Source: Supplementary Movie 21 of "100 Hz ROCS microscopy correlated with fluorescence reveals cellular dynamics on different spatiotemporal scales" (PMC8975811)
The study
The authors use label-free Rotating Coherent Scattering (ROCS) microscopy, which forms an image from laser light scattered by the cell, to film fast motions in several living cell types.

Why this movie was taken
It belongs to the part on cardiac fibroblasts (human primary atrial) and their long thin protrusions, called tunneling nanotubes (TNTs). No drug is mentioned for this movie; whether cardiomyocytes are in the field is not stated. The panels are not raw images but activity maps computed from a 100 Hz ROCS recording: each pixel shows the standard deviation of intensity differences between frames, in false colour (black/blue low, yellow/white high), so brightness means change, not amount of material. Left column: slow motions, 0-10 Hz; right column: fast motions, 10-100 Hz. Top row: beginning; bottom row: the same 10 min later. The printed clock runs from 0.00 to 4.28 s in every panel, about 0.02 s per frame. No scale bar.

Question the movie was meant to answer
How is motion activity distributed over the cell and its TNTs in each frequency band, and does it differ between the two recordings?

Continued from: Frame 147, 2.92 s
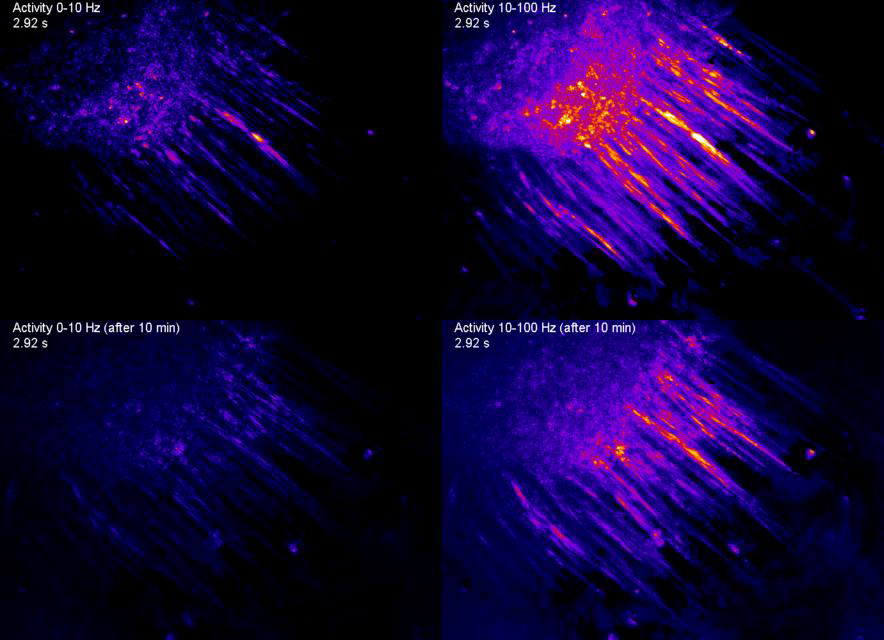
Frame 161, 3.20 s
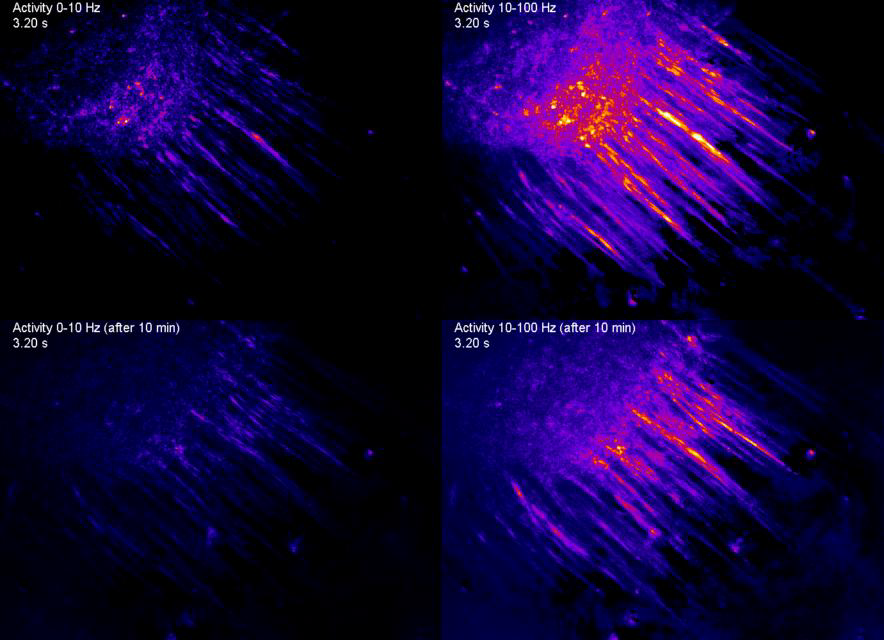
The fibroblast's far-side tube loses its strongest slow displacement, and its rapid jitter dips with it. In the first recording, the compact slow peak holds until about 3.1 s and then fades, as does the segment nearer the cell body; having lasted about as long as the half-second pooled in each slow map, it may record one much shorter movement. Fast activity at the peak falls by about a tenth while the nearer segment stays strongly agitated, so the jitter there is not wholly independent of the slow motion. The adjacent far-side tube remains quiet in both bands. The slow patch at a central tube's root begins to subside, while fast activity rises in central tubes near the base and farther out. A disturbance passing from root to shaft is possible, but separate local movements would look similar. The outlying tube keeps jittering mainly in its outer part.

In the later recording, fast activity intensifies along a far-side tube and at the upper-margin hotspot, while one patch among the lower tubes quietens. Slow motion near the bases dims as faint slow activity gathers along far-side tubes, and the cell body stays quiet.

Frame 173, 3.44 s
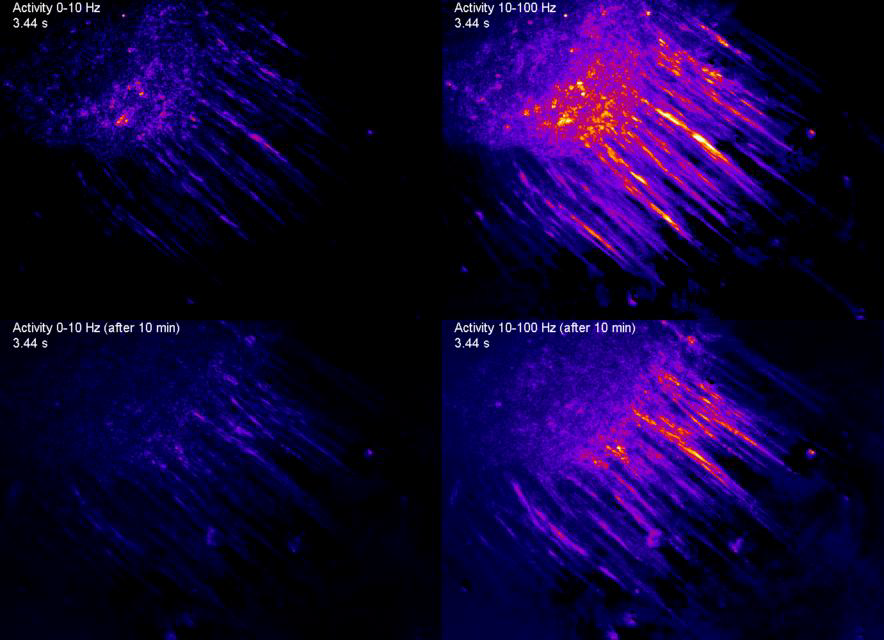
The fibroblast's agitation shifts back to its central tubes, supporting recurrent bursts there. In the first recording, two stretches of central tube, one near the base and one farther out, strengthen in the fast band, while slow activity eases in several central tubes. This favours rapid jitter after a local loss of tension or attachment over sustained bending. The outlying tube's fast activity weakens at its outer end and strengthens nearer the cell body, so agitation is unevenly distributed along one tube. The persistent far-side stretch keeps jittering; its slow motion fades further both at the old peak and just beyond it, with no sign of a packet moving outward. The adjacent far-side tube stays quiet. In the cell body, neighbouring slow spots strengthen together in place, perhaps clustered vesicles or a shifting cortical patch.

In the later recording, the far-side tube's fast burst and the upper-margin hotspot subside, while tube segments nearer the bases strengthen. Slow motion by the bases dims further. Even with a quiet cell body, its tubes exchange bouts of rapid motion within a few tenths of a second.

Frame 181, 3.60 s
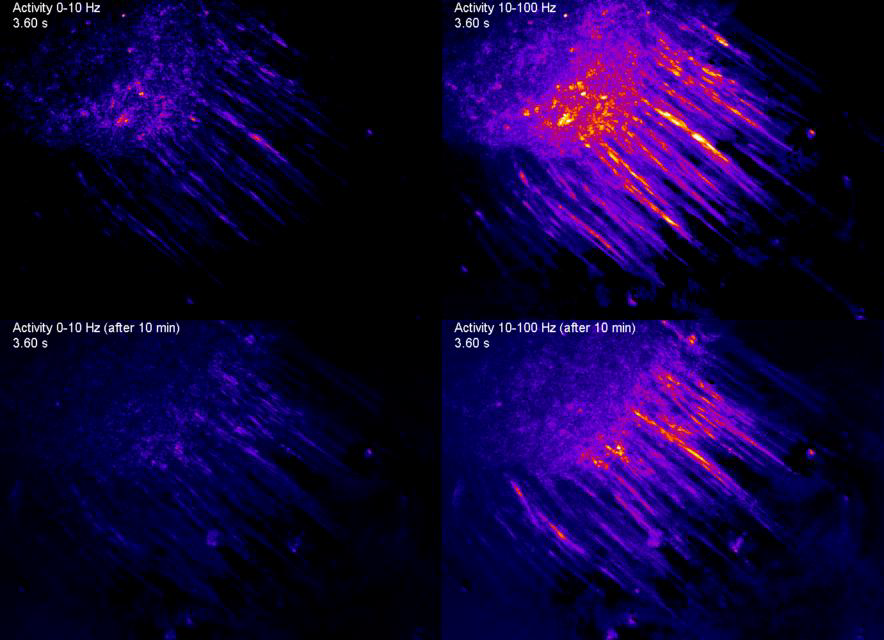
The fibroblast's central-tube burst fades farther from the cell body but persists nearer the bases. In the first recording, the two stretches that had just strengthened both lose fast activity, while the basal segment of the same tube gains a little, so agitation again differs along one tube. On the persistently jittering far-side tube, slow activity rises modestly at the same compact site without a matching fast rise, adding to the case for repeated small bends or cargo shifts there. The outlying tube calms further along its shaft while a short spot nearer the cell body strengthens. The cell body's hotspots stay in place.

In the later recording, two segments on the outlying side strengthen steadily in the fast band as several far-side tubes ease, another exchange of bouts between tubes. Slow activity rises modestly among the granules near the bases, reversing its recent dimming, while some far-side slow segments weaken. Vesicle or cortical rearrangement could cause this, but the rise is broad and comes mostly at the end, so a slight shift of the whole cell or of focus is also possible.

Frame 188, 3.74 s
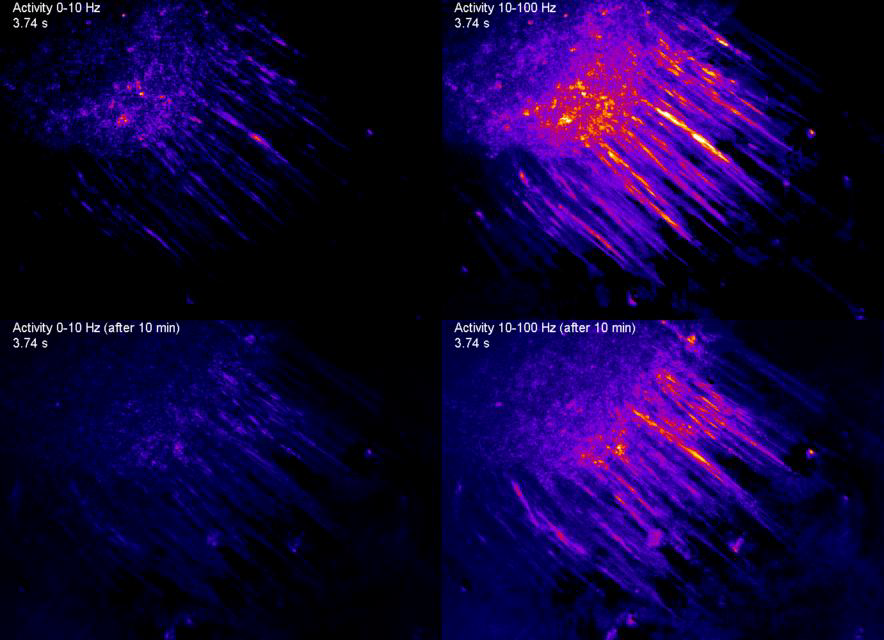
The fibroblast's outlying tubes gain slow motion just as their rapid jitter stays modest. In the first recording, a short segment well out on that side builds slow activity without a matching fast rise, which favours a local bend or cargo shift. The persistently jittering far-side tube keeps its compact slow peak in place and its fast activity becomes more continuous along the stretch, so its slow displacement has not yet left the analysis window. The central tubes' burst keeps easing, most clearly farther from the base. In the cell body, some slow spots sharpen while others dim, probably vesicles or cortical patches moving on their own.

In the later recording, the two outlying-side segments lose their fast activity steadily, ending another short bout, while short stretches of central tube just beyond the bases strengthen. The broad slow rise near the bases narrows to a small cluster; its brevity rules out a lasting focus shift, but not a momentary one.

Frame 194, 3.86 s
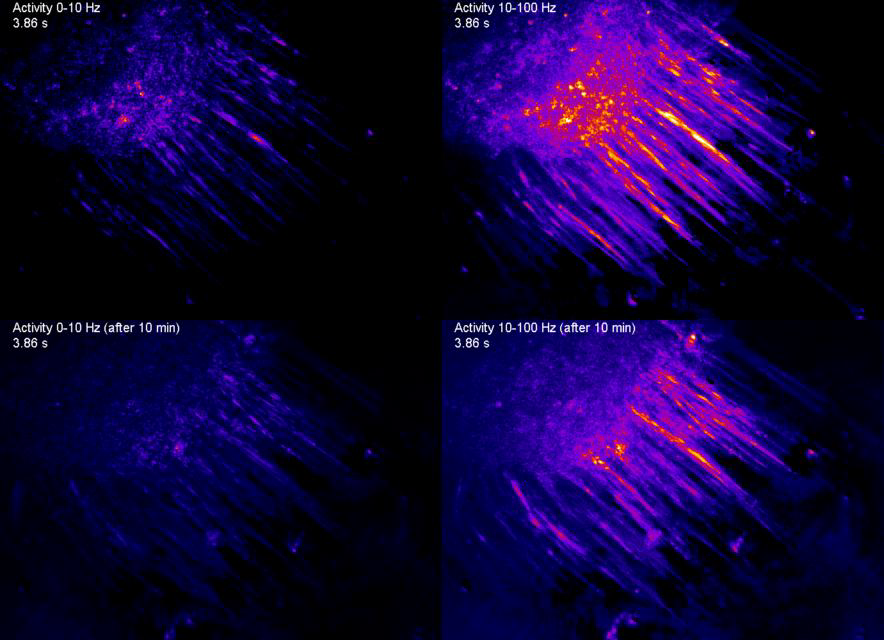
The fibroblast's outlying tubes add renewed rapid agitation while their slow displacement persists. In the first recording, the slow segment that had just built up well out on that side keeps its strength, while fast activity rises there and along the outer shaft and the short fast spot nearer the cell body fades. Slow and fast motion therefore overlap on this side, as a bend or cargo shift with accompanying jitter would. The central tube nearest the far side strengthens near its base in the fast band, although other central tubes change little. Slow motion also rises modestly across parts of these tubes and at a few spots in the cell body, perhaps a cortical shift at their shared base, although slight whole-cell or focus movement is possible. The far-side tube keeps its compact slow peak, slightly weaker at its margin, amid strong jitter.

In the later recording, the upper-margin hotspot intensifies and one spot by the bases sharpens as its surroundings calm. Such confined changes favour local membrane or vesicle motion in a cell body that is otherwise quiet.

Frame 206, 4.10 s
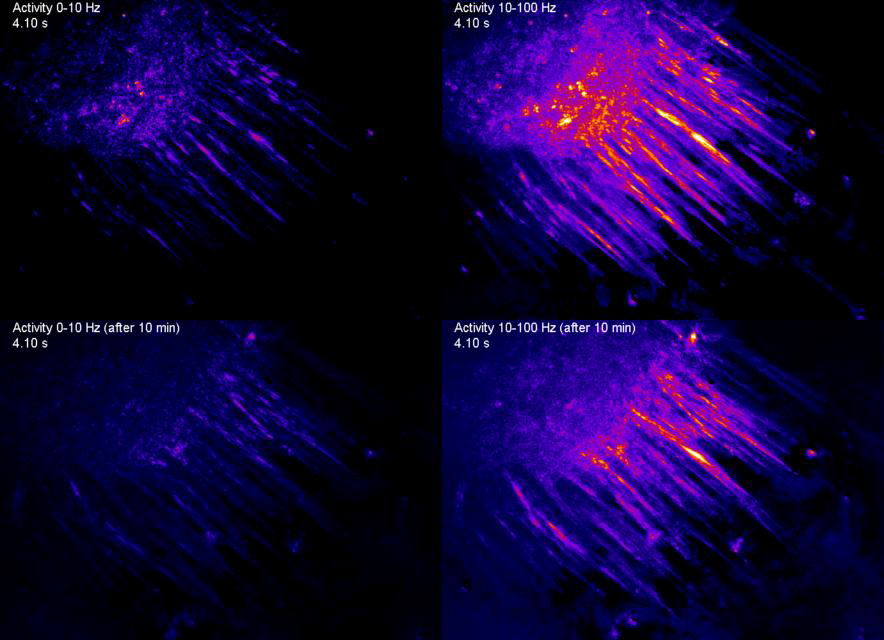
The fibroblast's far-side tube eases out of its slow displacement while its rapid jitter continues. In the first recording, the compact slow peak weakens in place, yet fast activity strengthens there as the segment nearer the cell body calms, leaving two segments with the outer one most intense. Repeated bending of a loosely held stretch, or a tethered vesicle, therefore remains likelier than sustained transport. Slow motion rises strongly along one central tube and more faintly along others, with fast activity rising only at a small basal site, suggesting gentle bending or cortical drift at their roots. The outlying tube's fast segment shortens and weakens, ending that bout.

In the later recording, slow activity fades at the compact spot by the bases and gathers along far-side tubes, while the fast hotspots by the bases also dim. One far-side tube stretch jitters strongly again. Because the bases calm as these tubes become more active, a uniform focus change is unlikely to explain these changes; local changes in tension, attachment or contents fit better. The upper-margin hotspot persists, and the rest of the cell body stays quiet.

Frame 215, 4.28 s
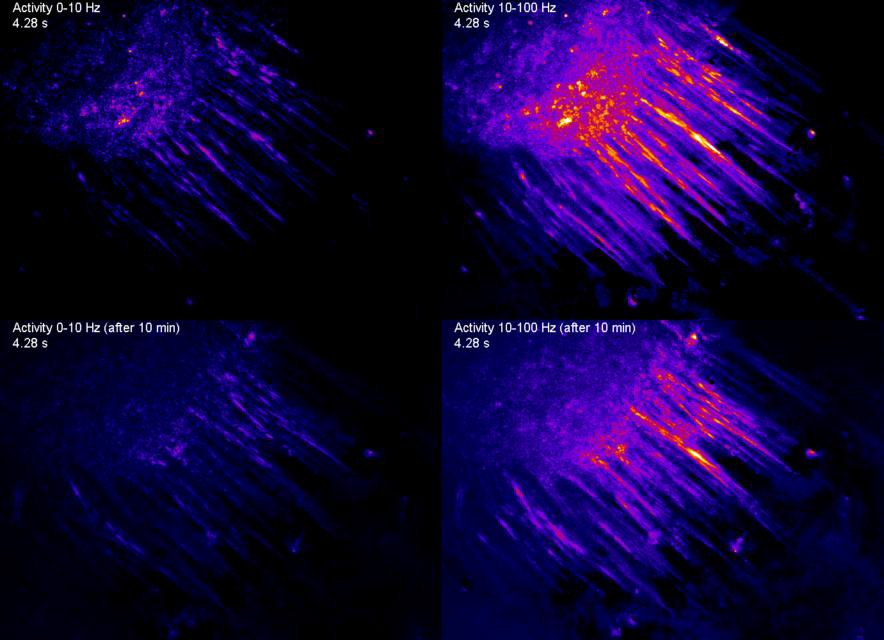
The fibroblast ends the recording with its far-side tubes becoming agitated again while its outlying tubes calm. In the first recording, the far-side tube that had been quiet since about 2.8 s regains fast activity, as do segments on two neighbouring tubes, so its restraint or loss of focus was reversible. The persistently jittering stretch stays active after its compact slow peak dims further, the outlying tube's fast segment falls to about half its opening strength, and the slow segment on that side disappears. Fast activity remains strong along central tubes near their bases. In the cell body, one slow hotspot weakens while its neighbour strengthens, again favouring separately moving vesicles or cortical patches.

In the later recording, fast activity eases on the outlying side and at part of the cluster by the bases, but the strongest far-side stretch stays active; slow motion hardly changes.

Bouts of motion within tenths of a second, partly set by the analysis window, are superimposed on shifts between tubes that last a second or more; local tension, attachment or contents probably set the sites. The lasting difference after 10 min is the quieter cell body. Because off-cell specks fade comparably, altered focus is a leading explanation, though reduced cellular activity or firmer adhesion may add to it. No cargo transport is demonstrated.

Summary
A human atrial fibroblast extends a fan of thin, nearly parallel tubes from its granular body. Jittering membrane, vesicles and cortex probably produce the fast activity; bending, cargo shifts or remodelling probably produce the slow. At 0.00 s, body and tubes are both active, and the outlying tube is strong in both bands; its slow motion largely fades by 0.92 s and its fast agitation falls irregularly to about half by 4.28 s. Central tubes show short fast bursts around 0.44, 2.0 and 3.4 s. One far-side stretch jitters throughout, with added slow episodes peaking near 1.1 and 2.9 s and weaker ones near 2.1 and 3.7 s. Slow maps pool about 0.5 s and fast maps about 0.15 s, so episode lengths near these values do not give the true duration of a movement. Some changes outlast the windows: a central tube's base calms to about half its fast activity by 2.0 s, the inner part of the jittering far-side tube becomes about half as active again from about 1.8 s, and a neighbouring far-side segment goes quiet from about 2.8 s until nearly 4.2 s. Active sites rise and fall in place. In the paper's Movie 20, which shows this cell's scattered light over one second, neighbouring points along a tube fluctuate together without delay. Both favour bending or tethered contents over transport. Cargo at 1 µm/s would have crossed about 4 µm and should have been seen, but mitochondria in nanotubes between heart cells averaged only 17.5 nm/s (PMC5833423), too slow to show here. Ten minutes later the tubes remain, with local bouts of motion, but the body is much quieter.

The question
Partly answered. In the first recording, fast activity is densest in the cell body near the tube bases and in elongated tube segments; slow activity is weaker and patchier, concentrated at a few body spots and short tube stretches. After 10 min, the granular body has just under half its activity in both bands throughout the recording. Central tubes keep about 57% of their fast activity and far-side tubes about 86%; the strongest far-side segments lose about a quarter in both bands, but average slow activity among these tubes is not lower, partly because the background is hazier. Off-cell specks also fall to about 53–61% of their peak fast activity, with two of them appearing broader. Altered focus or illumination could therefore explain much of the difference, and a change in cell activity or adhesion is not established. Magnitudes assume shared colour scales, and only one cell and two recordings are available. The opening frame of the first recording overstates weak activity.

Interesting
1. A far-side tube stretch is the most fast-active tube site in both recordings, within about 0.3 µm of the same position. Movie 20 shows that it scatters less light than the body, so bright scattering alone does not explain its activity. A lasting slack, weakly attached or vesicle-bearing site could. Confident of the site, unsure of the cause; continuous recording with membrane, adhesion and vesicle labels would test it.

2. Slow and fast activity are only partly separable. They rise and fall together at several tube sites (correlations about 0.5–0.8) and less so at the persistent far-side stretch (about 0.4). Some apparent slow rises without fast ones arise because the two maps pool different times. Motor-driven shifts over thermal jitter remain possible; ATP depletion or motor and actin inhibitors, analysed with matched windows, would test it.

3. The cell body quietens more than the far-side tubes over 10 min. Defocus would blur fine granular motion more than long tubes, and the fading specks point that way; separate regulation of body and tube mechanics, or a response to illumination, is less well supported. Repeats with focus locking, unilluminated intervals and fixed reference beads would distinguish these.

